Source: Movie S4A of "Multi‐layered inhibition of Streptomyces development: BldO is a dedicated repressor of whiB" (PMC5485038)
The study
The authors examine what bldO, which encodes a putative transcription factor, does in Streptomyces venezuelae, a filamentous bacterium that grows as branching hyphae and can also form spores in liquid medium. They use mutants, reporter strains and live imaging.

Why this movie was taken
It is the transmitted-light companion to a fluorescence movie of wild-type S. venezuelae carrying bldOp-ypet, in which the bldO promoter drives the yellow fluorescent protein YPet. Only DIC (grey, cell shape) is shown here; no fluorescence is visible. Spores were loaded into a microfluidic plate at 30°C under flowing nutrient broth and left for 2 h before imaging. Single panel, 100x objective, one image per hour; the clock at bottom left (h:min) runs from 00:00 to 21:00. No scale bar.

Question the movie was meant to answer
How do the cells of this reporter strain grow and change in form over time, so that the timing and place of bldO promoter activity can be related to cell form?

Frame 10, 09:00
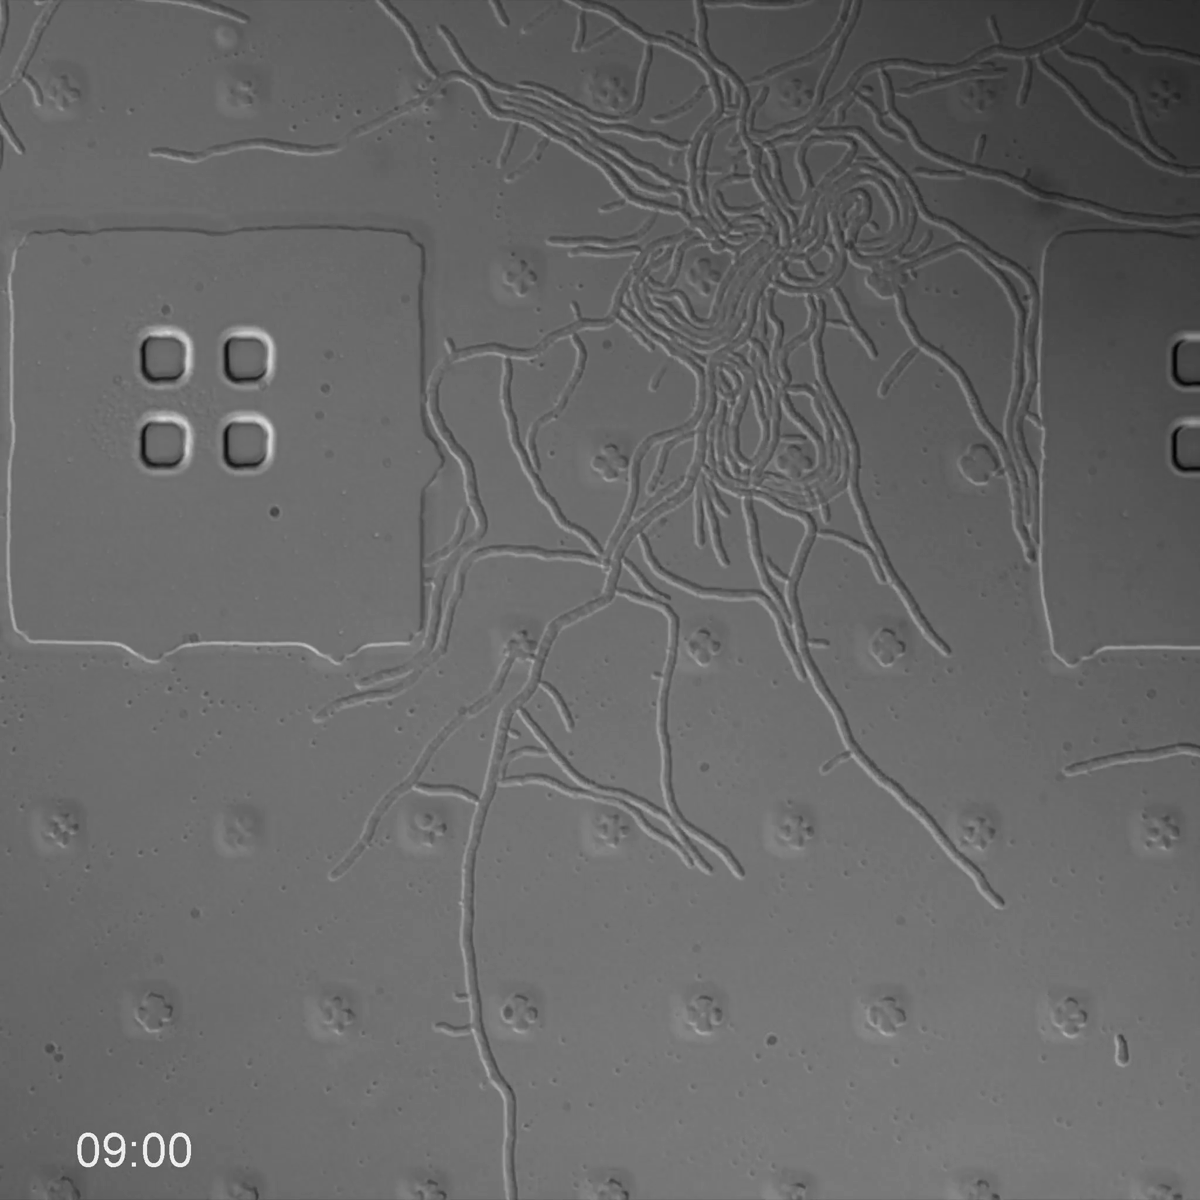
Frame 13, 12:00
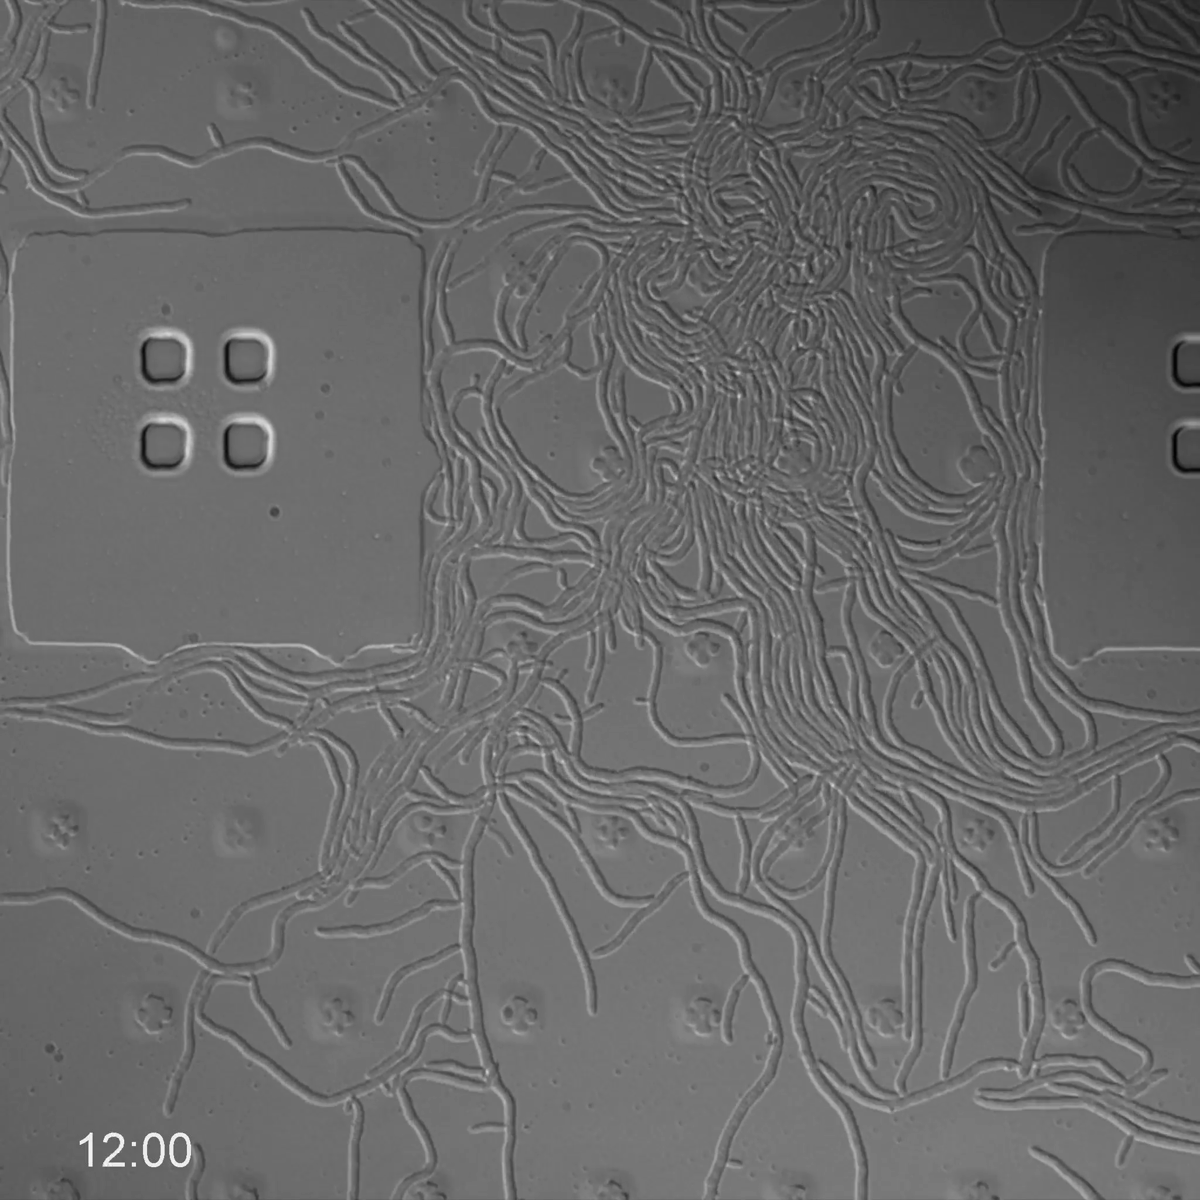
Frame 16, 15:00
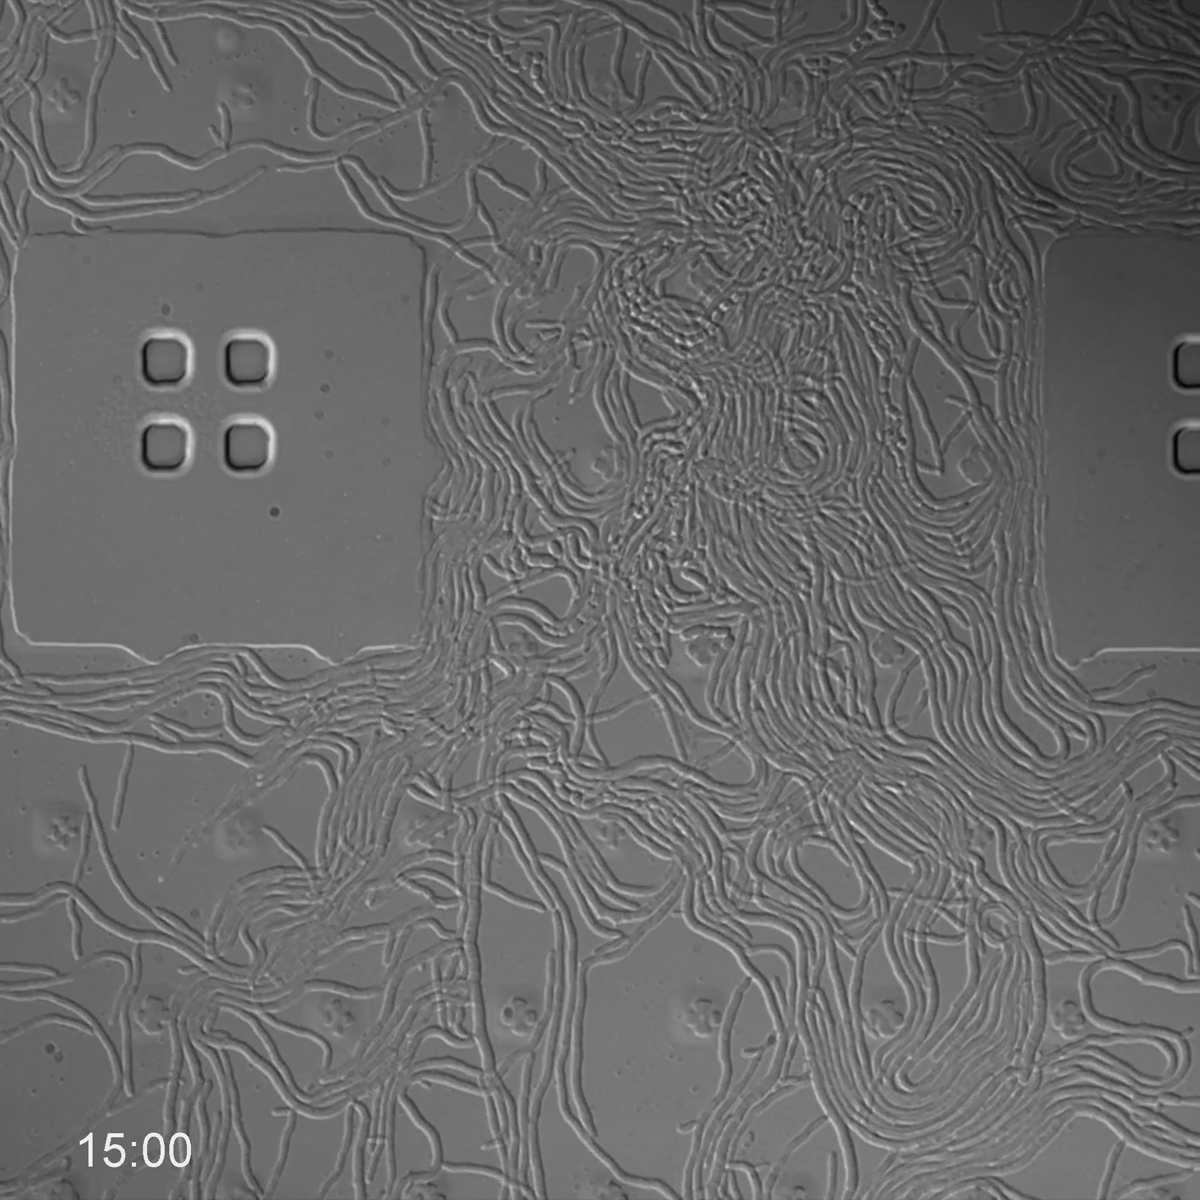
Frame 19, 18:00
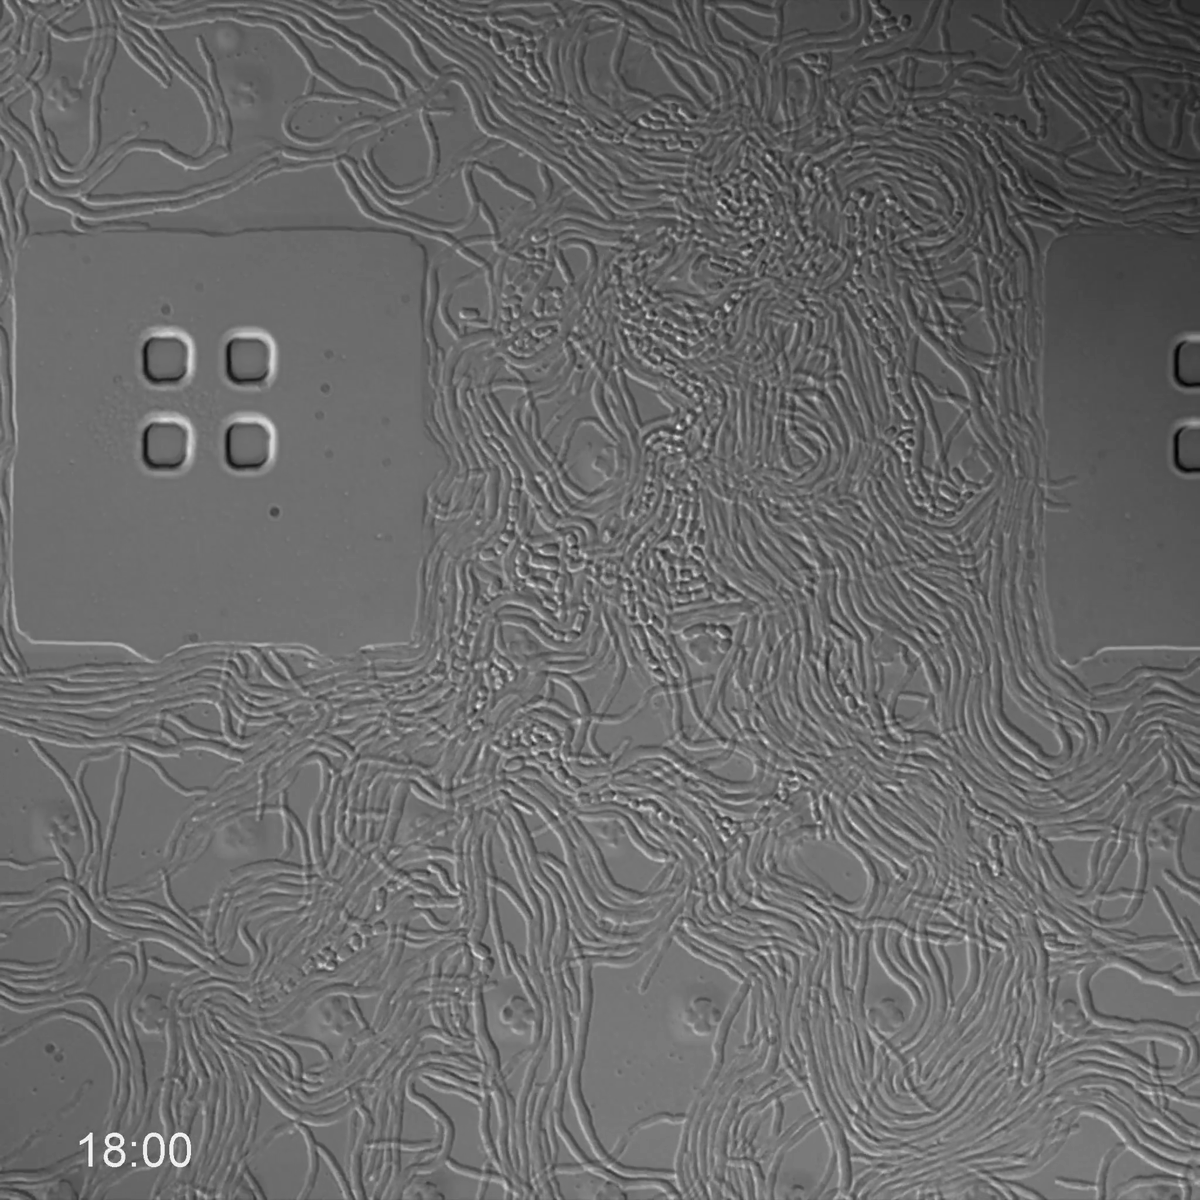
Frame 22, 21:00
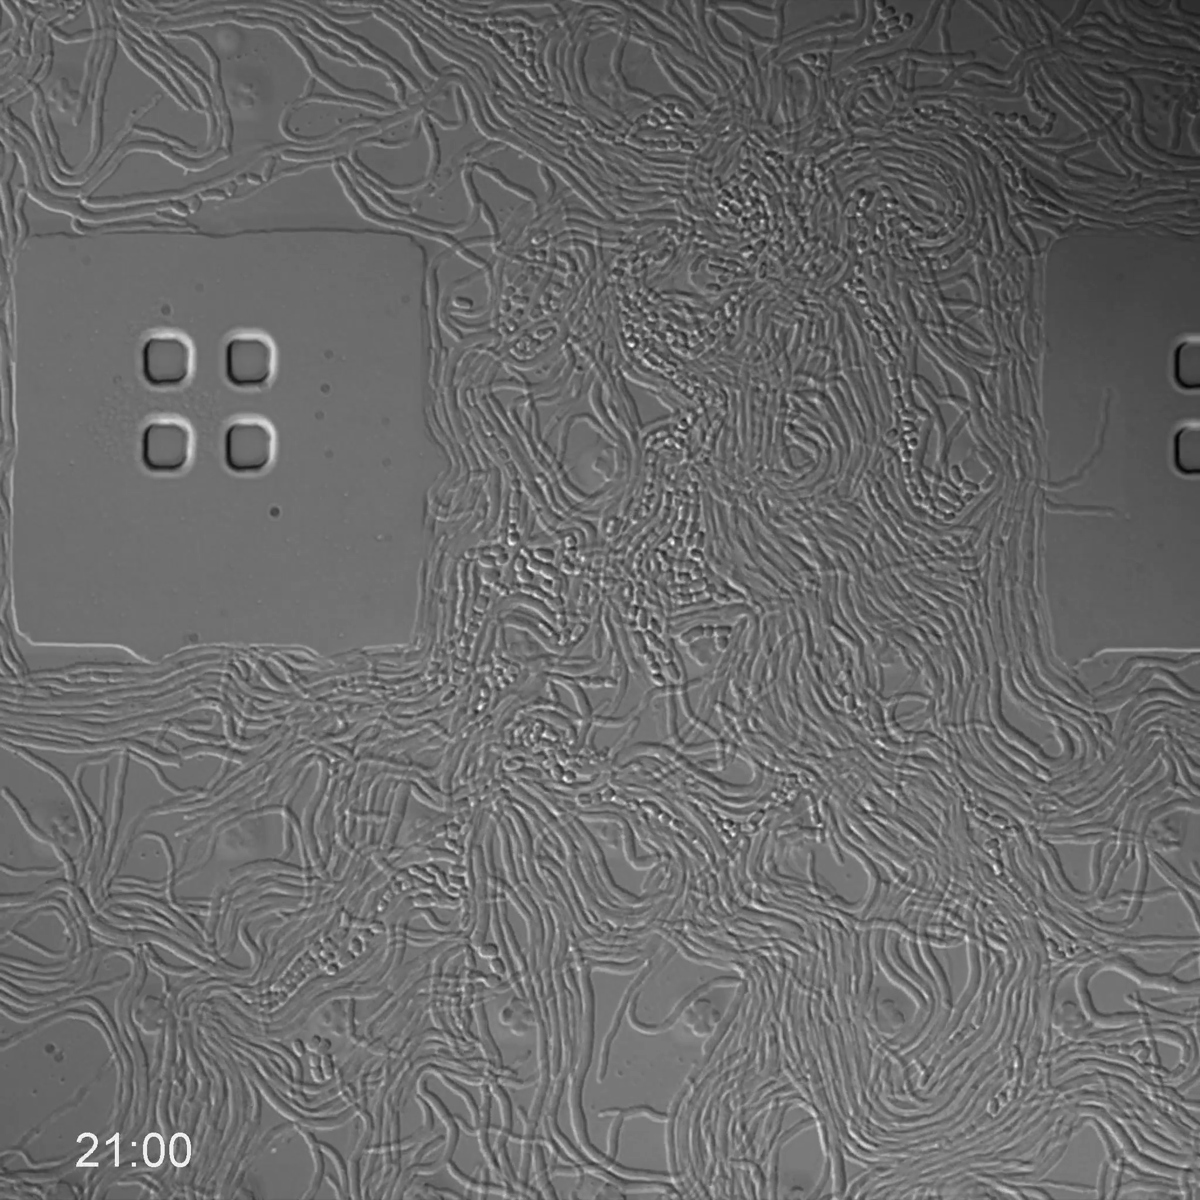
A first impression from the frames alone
Neighbouring hyphae take opposite fates: single beaded filaments run between smooth ones. Frames show: from about 15:00, and clearly by 17:00 to 21:00, narrow rows of beads follow individual strands while touching parallel hyphae stay smooth to the end. Established: sporulation septation uses FtsZ ladders along a whole hypha, under Bld and Whi control. Inference: neighbours within a cell width or two share nearly the same medium and pressure, so an internal variable such as age, lineage, regulator level or cross-wall-bounded compartment identity probably sets commitment. The sharp borders suggest an all-or-none switch in each compartment.

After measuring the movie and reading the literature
Adjacent bacterial threads turn to spores separately
Bacterial filaments lying side by side do not all turn into spores together: some divide into beads while touching neighbours stay smooth, and those that bead tended to be brighter for the bldO reporter in the hours before.

Streptomyces venezuelae hyphae make spores by dividing along their length, which in DIC turns a smooth strand into beads. The first reader noted that touching strands do not do this together. That is correct: from 15:00, single rows of beads run between smooth parallel strands, with stable registration and no repeated frames.

'Opposite fates' goes further than the movie. Bead texture rises from 2.7% of hyphal area at 15:00 to 13.1% at 21:00 and is still rising at the end. Some smooth strands bead later. Others stay smooth, and in wild-type movie S1 many are smooth at 27:00. Delay and non-commitment cannot be separated here.

S4B shows the same field and lets one ask whether neighbours differ inside. Single hyphae become bright for bldOp-YPet at 12:00 to 14:00 beside dim ones. Patches newly beaded at 17:00 had been 1.23 times brighter three hours before than smooth hyphae within 35 px, in about 77 of 116 patches; displaced patches never exceeded 1.04. The relation held in 34 of 42 local tiles. The empty-vector movie stays nearly dark. It is a tendency: about a third of patches were no brighter, the effect weakens to 1.11 by 21:00, brightness at zero lag does as well, and some bright strands are smooth at 21:00. The reporter marks a state and does not show what causes it.

S1 agrees. Ladders fill some hyphae while adjacent ones carry scattered rings, and 3 followed by eye later bead. One ladder begins abruptly at a ring, with a smooth hypha apparently continuing beyond. That fits a cross-wall border, but it is one unstained example among parallel strands. Layering, lineage, age and an all-or-none switch remain untested. In the bldO mutant most biomass sporulates, yet smooth strands remain among spores at 20:40, so the mixture does not depend wholly on BldO.

The source paper already says that ladders form in each reproductive hypha, that many wild-type hyphae are undifferentiated after 24 h, and that the bldO promoter rises in sporogenic hyphae just before septation; Figures 3 and 5 show mixed hyphae. Related papers describe septation within single sporogenic hyphae and cross-walls as compartments. The finding is real and ordinary. What remains is the size of the reporter difference between neighbours, and whether borders are cross-walls.

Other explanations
1. Smooth neighbours are only later (about 55% for most of them; part of the best explanation). For: new beads each hour; in S1 a neighbour forms its ladder about 2 h later (1 pair, by eye). Against: many S1 hyphae are still smooth at 27:00.
2. Layering or unequal access to medium (about 10 to 15% as main cause). For: crossings and out-of-plane bundles, no z-stack. Against: apparently in-plane touching strands differ, and reporter brightness already differs. Not excluded.
3. Colony-scale nutrient or age gradient alone (about 5%). For: first beads near the centre, and the pooled AUC is higher than the within-tile AUC, so position matters. Against as sole cause: matched neighbours differ.
4. Optical or focus artefact (under 3%). Against: in S1, ladders precede DIC beads in 3 hyphae followed by eye, and YFP itself becomes beaded in S4B.
5. Lineage or hyphal age within the neighbourhood: cannot tell; strands could not be followed through bundles.
6. Autofluorescence: S5B stays nearly dark over the same hours, though equal display scaling is not guaranteed.

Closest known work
Nearest: PMC5485038 (opened, passages), the source: same movies and same general result; no neighbour-by-neighbour measurement. PMC6428758 (opened, passages): S. venezuelae ladders in sporogenic hyphae against scattered vegetative cross-walls, and the whole biomass of a bldC mutant sporulates; different regulator. PMC4852455 (opened, passages): about 30 single sporogenic hyphae timed from growth to spores; no comparison with smooth neighbours in passages read. PMC8748795 (opened, passages): cross-walls make compartments and SepX loss impairs coordinated development; no neighbour fates in passages read. PMC8410768 (opened, passages): treats culture development as synchronous. PMC1249576 (abstract only): spatially heterogeneous development in S. antibioticus. Left as new: only the size of the neighbour-level reporter difference before beading.

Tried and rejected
Rejected drift and repeated frames. Rejected colony position as sole cause. Rejected as proof of a border the S-shaped hypha near x 540, y 630: the bright segment may be a separate overlapping hypha. Lineage tracing not possible at hourly intervals through bundles. Bimodality not tested: the YFP movie is display-scaled, compressed and full of overlaps. The bldO mutant does not abolish the mixture. Corrected on review: the 1.27 ratio belongs to patches new at 16:00, not 17:00 (frame 17 is clock 16:00).

